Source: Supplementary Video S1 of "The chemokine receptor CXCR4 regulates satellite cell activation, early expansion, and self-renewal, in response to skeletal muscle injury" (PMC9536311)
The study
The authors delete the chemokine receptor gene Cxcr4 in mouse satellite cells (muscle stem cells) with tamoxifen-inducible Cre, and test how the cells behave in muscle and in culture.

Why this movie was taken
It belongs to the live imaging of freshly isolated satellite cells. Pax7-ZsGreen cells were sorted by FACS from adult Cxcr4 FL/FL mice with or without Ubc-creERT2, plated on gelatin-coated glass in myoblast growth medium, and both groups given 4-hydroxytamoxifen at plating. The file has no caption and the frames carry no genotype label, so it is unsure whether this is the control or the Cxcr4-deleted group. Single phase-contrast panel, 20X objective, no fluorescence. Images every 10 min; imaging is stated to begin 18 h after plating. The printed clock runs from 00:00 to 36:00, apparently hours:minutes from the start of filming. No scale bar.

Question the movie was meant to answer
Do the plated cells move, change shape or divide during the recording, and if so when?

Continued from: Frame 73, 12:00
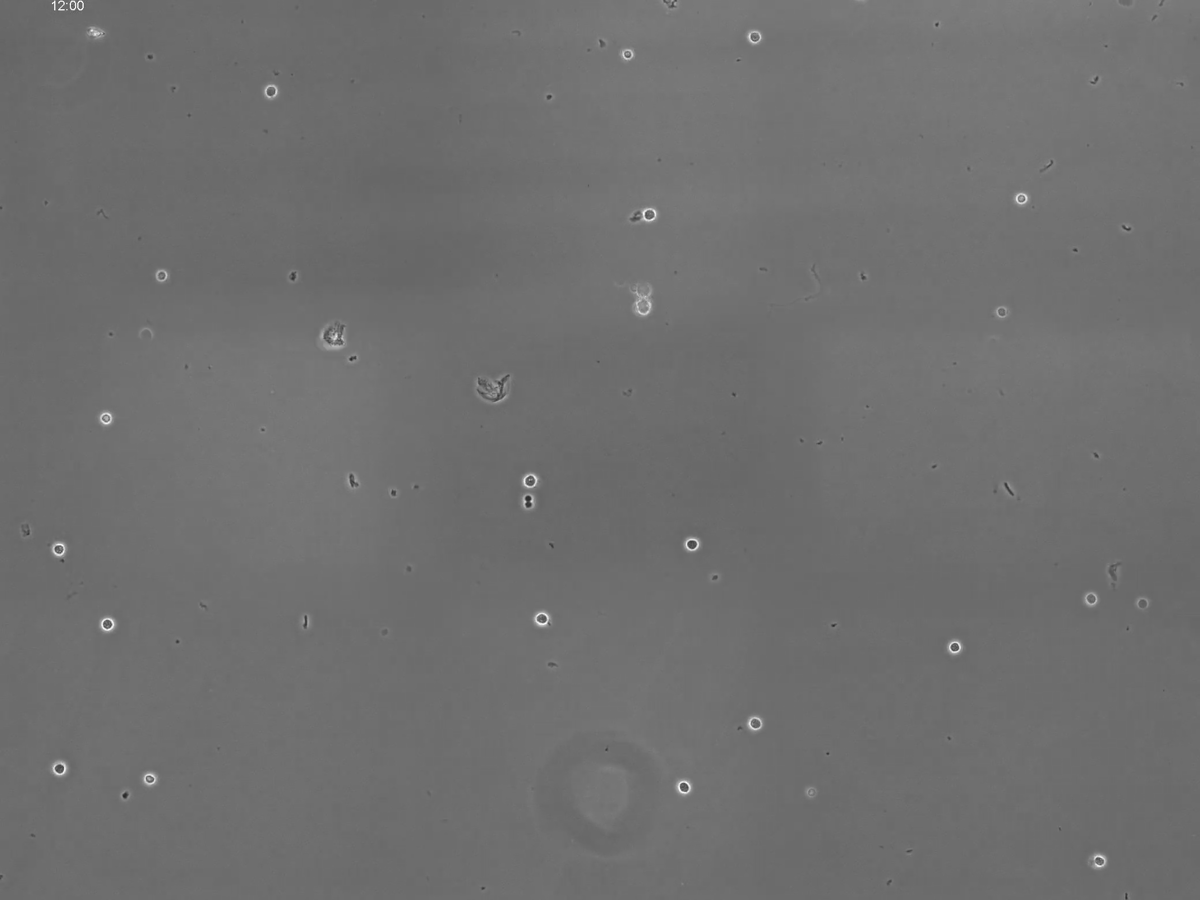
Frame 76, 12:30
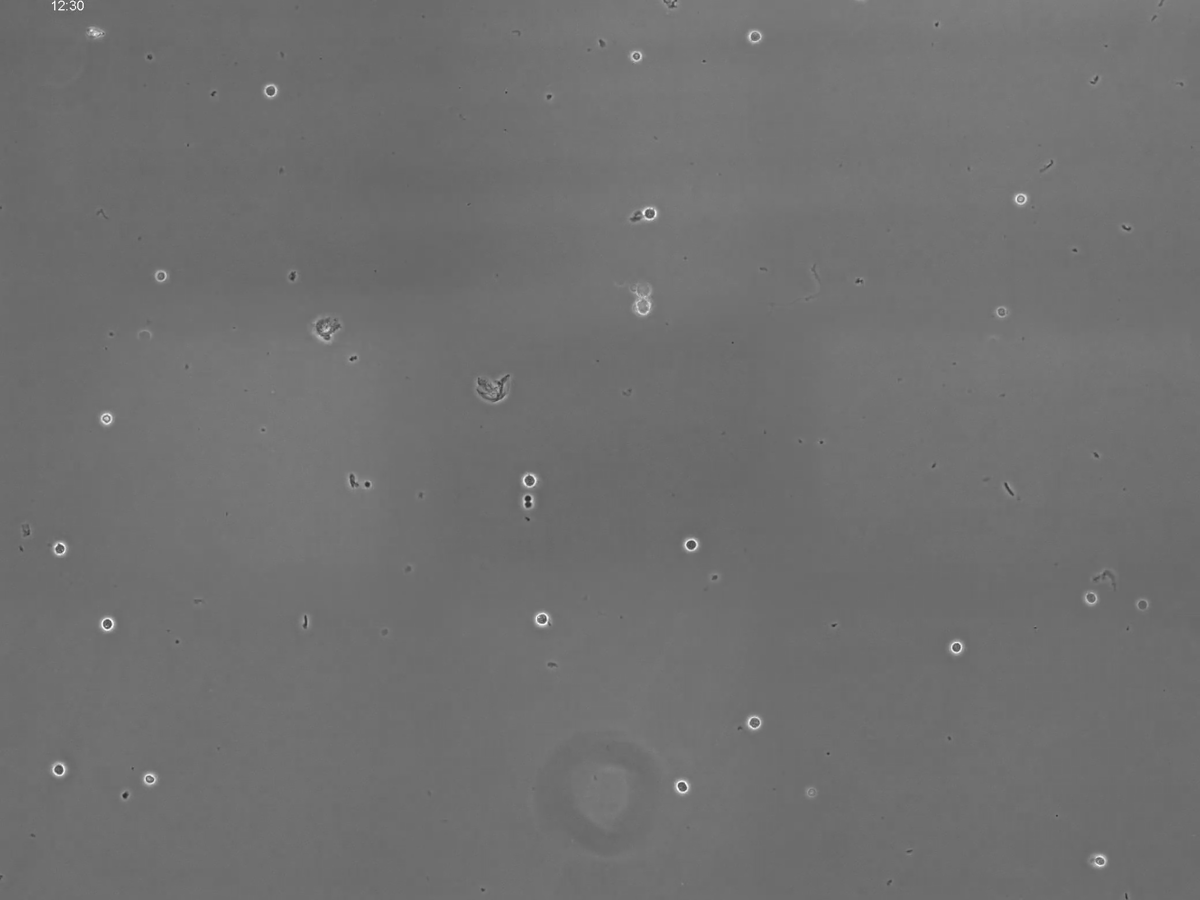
The satellite cells are still in the rounded lag phase at 12:30, about 30.5 h after plating. The resident cells keep their bright halos and places, and none spreads, elongates or divides. Half an hour is short for cytoskeletal remodelling, so this adds little to the choice between slow activation, weak attachment and poor viability.

The one mobile cell, near the top of the field, again fails to hold a direction: it slips back by about half a diameter over 20 minutes, then jumps forward by more than a diameter in the last ten. It remains spherical with no visible leading edge. A dark debris speck nearby in the left-central area moves about as far and also changes course before ending beside a fixed fragment, and the ragged body keeps turning. Passive jostling of a loosely held cell remains the simplest reading, though brief blebs could go unseen.

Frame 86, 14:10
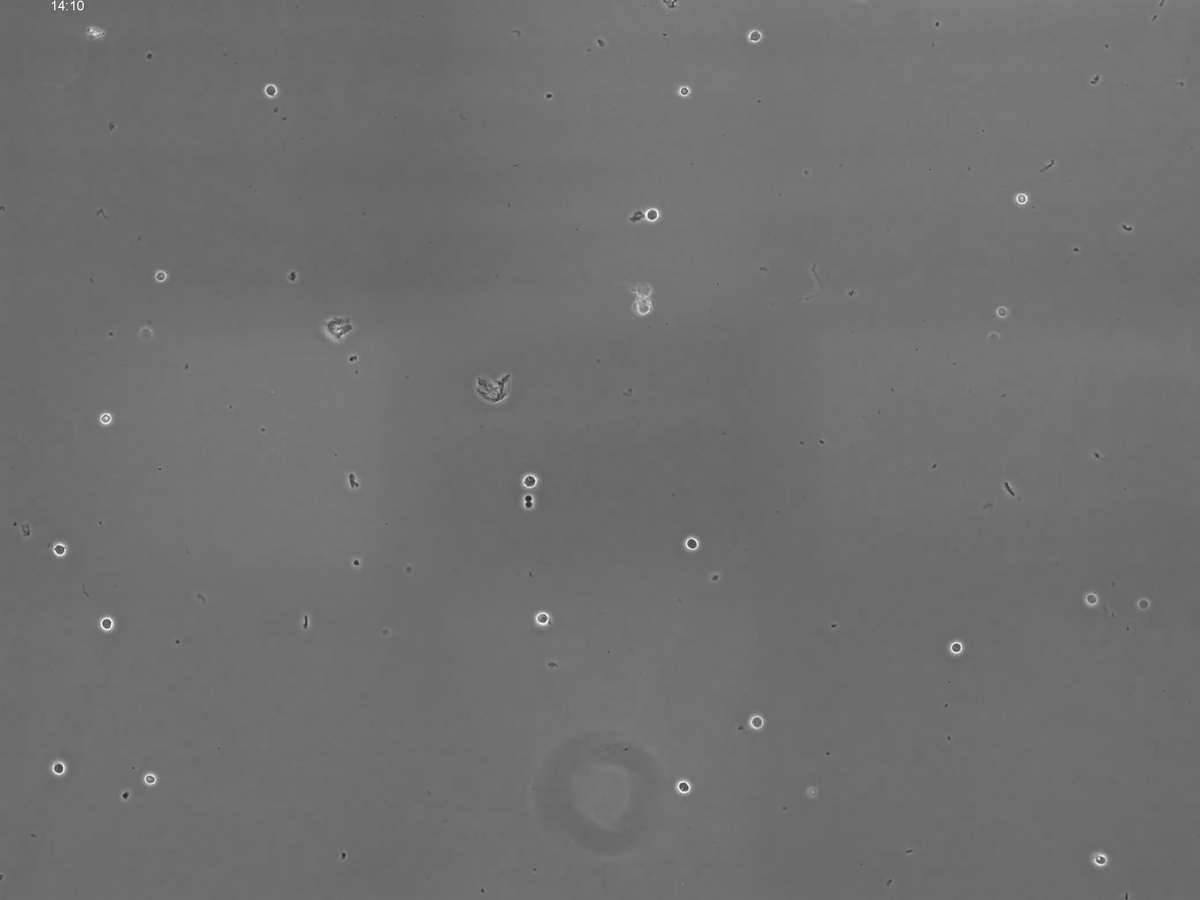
Some satellite cells continue to grow at 14:10, about 32 h after plating, although none has begun to spread, elongate or divide. The central cell is now about 9% wider than at the start, while the lower-central, bottom-centre and fragment-side cells are 4 to 5% wider. Small cells with bright centres have not enlarged. This unequal enlargement suggests asynchronous activation and weighs against poor viability in the cells that grow, though swelling is not excluded. The growing cells still keep bright halos and hold their places, so growth is running ahead of any visible remodelling for migration; weak adhesion could also keep them round.

The one mobile cell, near the top of the field, advances about two diameters by 12:50, stalls, moves on by 13:20, then doubles back before moving forward again, ending four to five diameters away. It stays spherical, with no visible leading edge or lasting polarity. The debris speck beside the fixed fragment swings to its other side and back, then drifts farther than this cell travels. With motorless material moving this way, passive jostling remains the best explanation, although brief blebs could go unseen.

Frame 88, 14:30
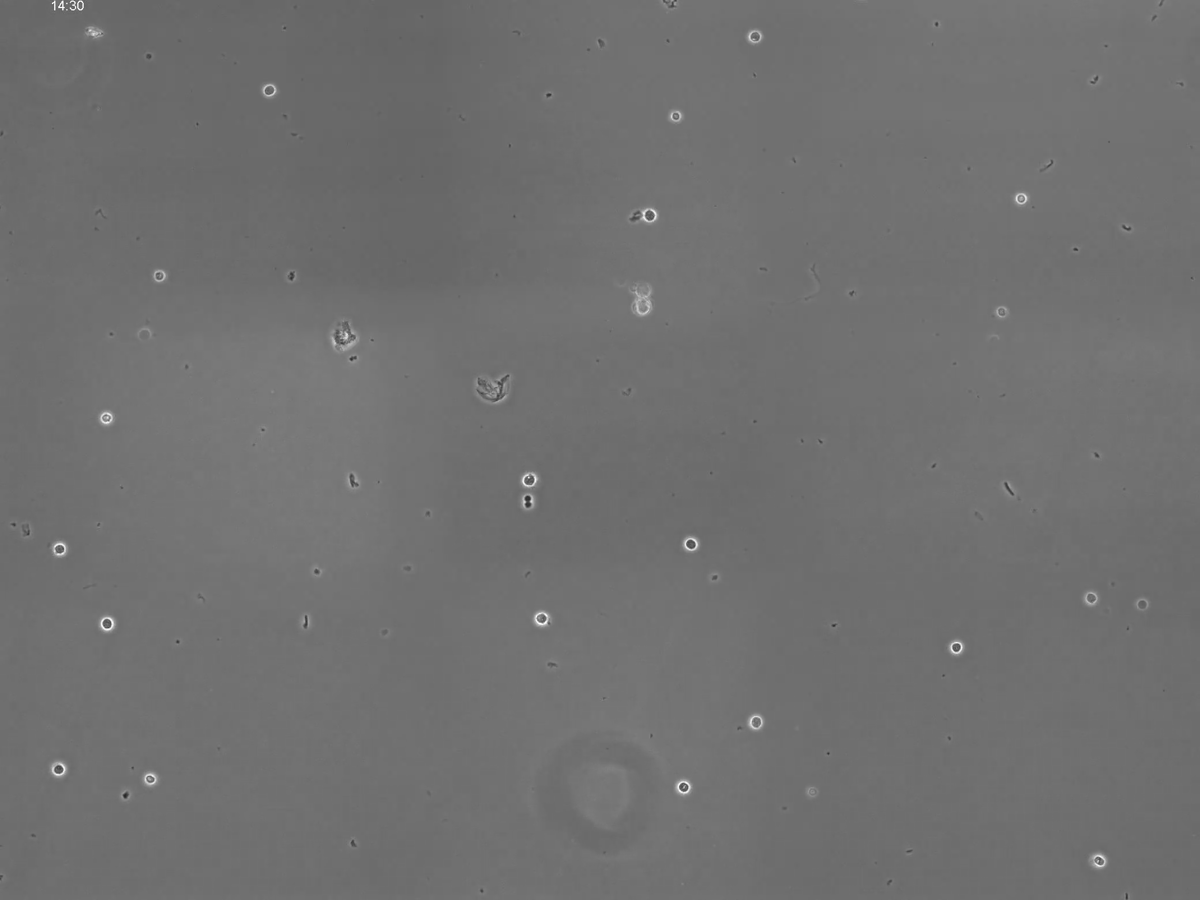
The satellite cells show no further change at 14:30, about 32.5 h after plating. The residents keep their bright halos and places, and none spreads, elongates or divides. Twenty minutes is too short for growth of the kind seen so far to advance measurably.

The one mobile cell, near the top of the field, covers about two diameters, roughly one in each ten minutes, without doubling back this time but with a slight turn. It stays spherical with no visible leading edge. A dark debris speck in the left-central area travels farther over the same interval and changes course sharply, while the ragged body turns again. One short, steadier run therefore does not show self-driven migration, although unseen blebs remain possible.

The large paired body near the centre remains fixed. The small vesicle and the faint arc beside its paler lobe have been there since the start of filming, so they are not new protrusions; they are probably loose membrane on a damaged cell, since the body neither advances nor flattens.

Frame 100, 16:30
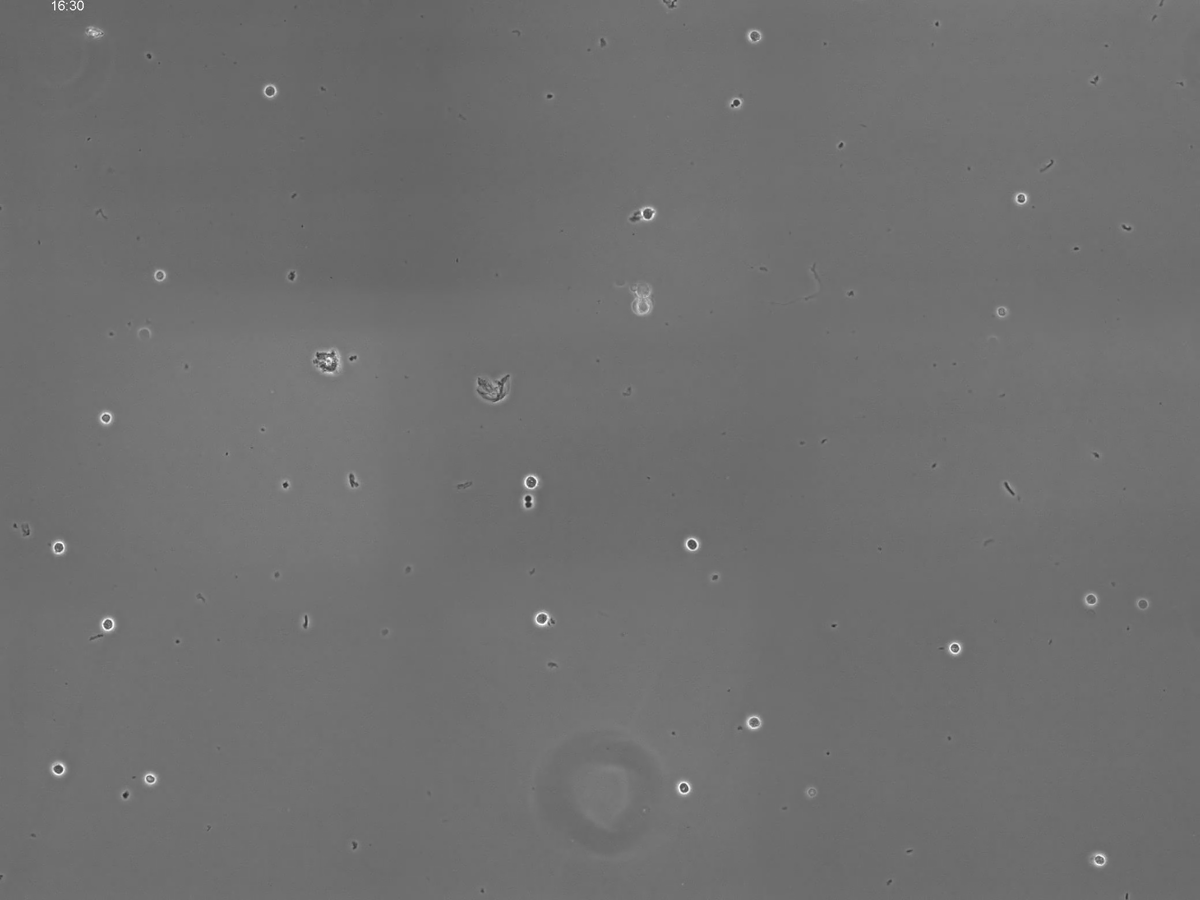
The mobile satellite cell near the top changes state abruptly between 15:10 and 15:30. It travels as a pale sphere with a bright centre until 15:10, then becomes a dense, dark body with a small dark satellite attached to its side, and both persist to 16:30. Condensation with blebbing in a dying cell is the likeliest reading, although captured debris could form the side body. Flattening or directed crawling would argue for activation instead, but neither is seen. It also changes course, ending about four diameters from its 14:30 position; a motorless speck in the left-central area drifts even farther, so passive transport remains sufficient.

Two pale-centred residents, one near the left edge and one on the right, also lose their bright centres during these two hours while staying smooth and in place. Part of that contrast change could therefore come from slow shifts in height or density rather than death.

Elsewhere, growth continues without spreading: at 16:30 the central cell is about 11% wider than at the start, and the lower-central and bottom-centre cells about 7%. Loose specks lie beside two residents, so a small dark bump need not be a protrusion. None divides.

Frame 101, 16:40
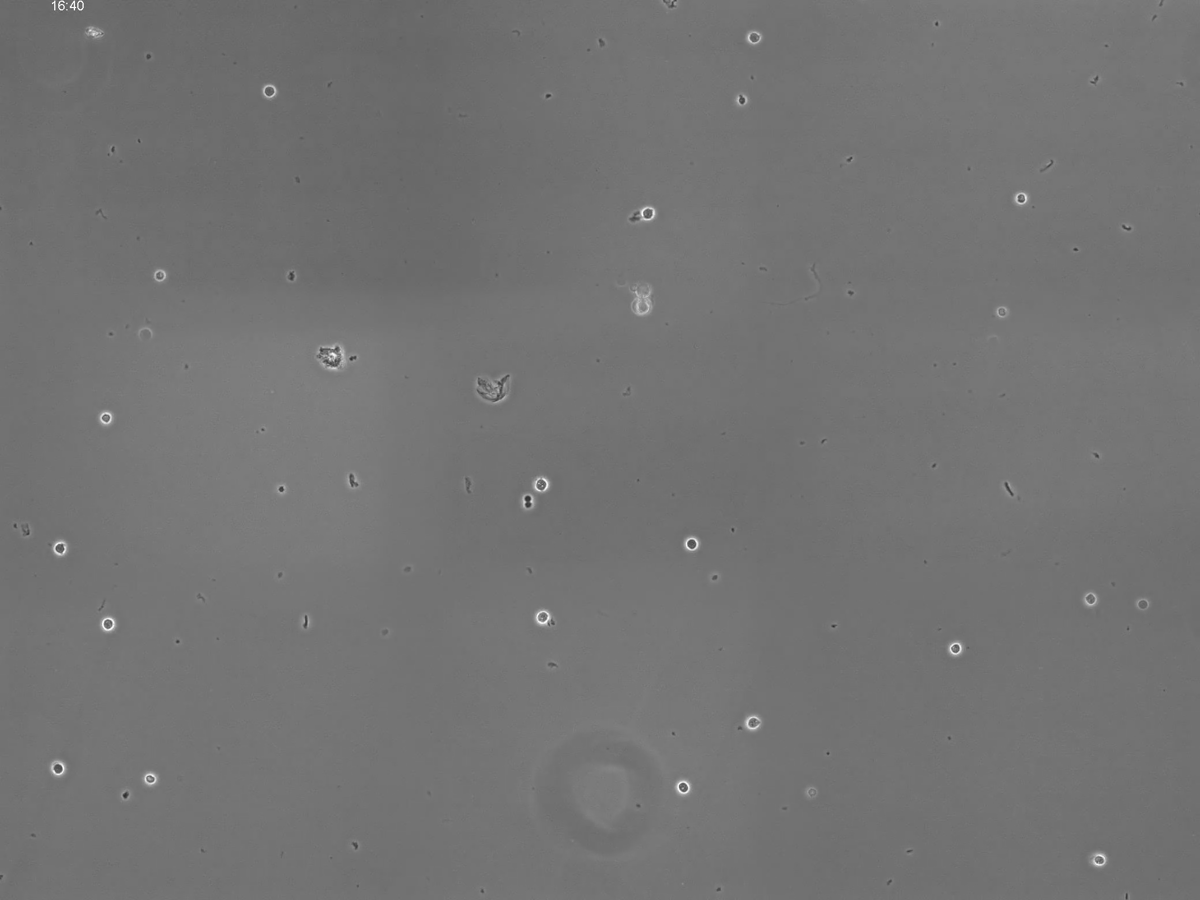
One resident satellite cell, in the central pair of objects below the ragged bodies, has now moved for the first time. It shifts by roughly three quarters of a diameter in ten minutes, while the dark doublet beside it stays fixed. The cell remains round with a bright halo and no visible leading edge, although its interior looks more granular. This could be the start of motility, with cortical contraction or small blebs pulling a weakly attached cell. It could equally be a loss of grip, since a loose fragment nearby turns through about a right angle and the ragged body also shifts. Continued travel in one direction, or flattening, would favour active migration.

The knobbly cell near the top advances about half a diameter and keeps its dark, uneven outline, without clear fragmentation or spreading, so death, blebbing and captured debris all remain possible. The other residents hold within a small fraction of a diameter, and none divides.

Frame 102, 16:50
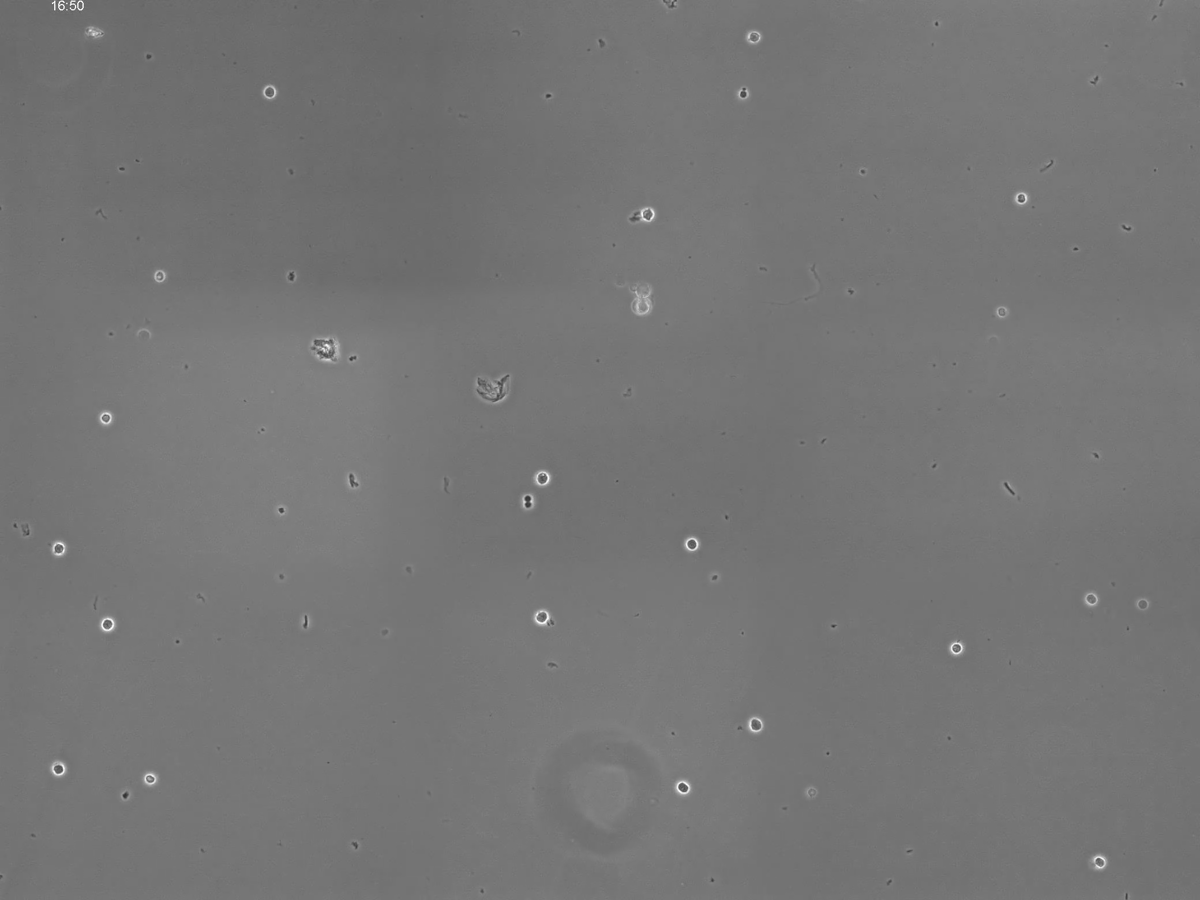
The central satellite cell above the dark doublet moves for a second consecutive interval, so its first shift was not a single slip. It travels about another half diameter, widening its gap from the stationary doublet, and stays round, granular and bright-haloed with no visible leading edge. Weak cortical contractions or small blebs could be moving it as activation begins. But the knobbly cell near the top shifts almost the same distance in nearly the same direction, and the ragged body also moves that way while turning. Two loose specks travel farther, one down the field and one sideways, so local jostling of a poorly gripped cell explains the movement equally well.

The knobbly cell keeps its dark, uneven outline without clear fragmentation or flattening, which leaves death, blebbing and captured debris unresolved. A lower-central resident loses a small notch and shifts by about a quarter diameter, too little to call polarisation. The other residents essentially hold their places, and none spreads or divides.

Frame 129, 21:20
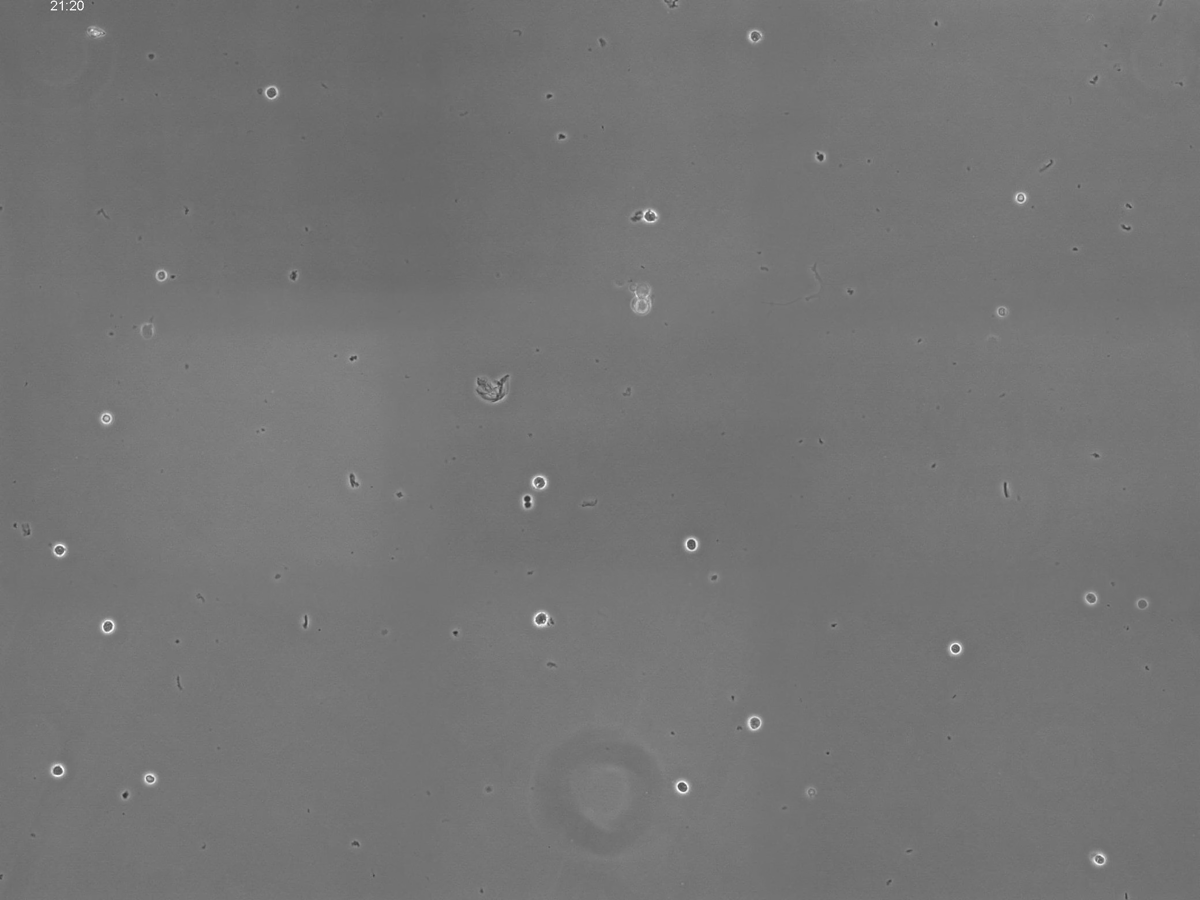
The central satellite cell makes a brief protrusion. It slips back about half a diameter toward the doublet by about 18:20, then from about 18:50 to 19:10 a short, blunt process appears on the side facing the doublet and the cell edges closer. The process is gone by 19:30 and the cell then stays put. A bleb or short-lived cortical protrusion would fit, as blebbing drives satellite-cell movement in other settings [PMC8523994], but loosely attached debris or tilting could look similar. It did not begin sustained migration.

Growth makes activation more credible. By 21:20, about 39 h after plating, this cell is about 14% wider than at the start, the lower-central cell 12% and the bottom-centre cell 10%, and some look granular. Small bright-centred cells have not enlarged. None spreads or divides.

The dark mobile cell near the top blurs and is almost lost from focus between about 18:20 and 19:30, then returns with the same side body, ending about seven diameters away. It has evidently lifted off the gelatin, so this travel cannot be crawling. The ragged body drifts a similar distance, fades and is gone by 21:20, which again shows that the medium carries loose material.

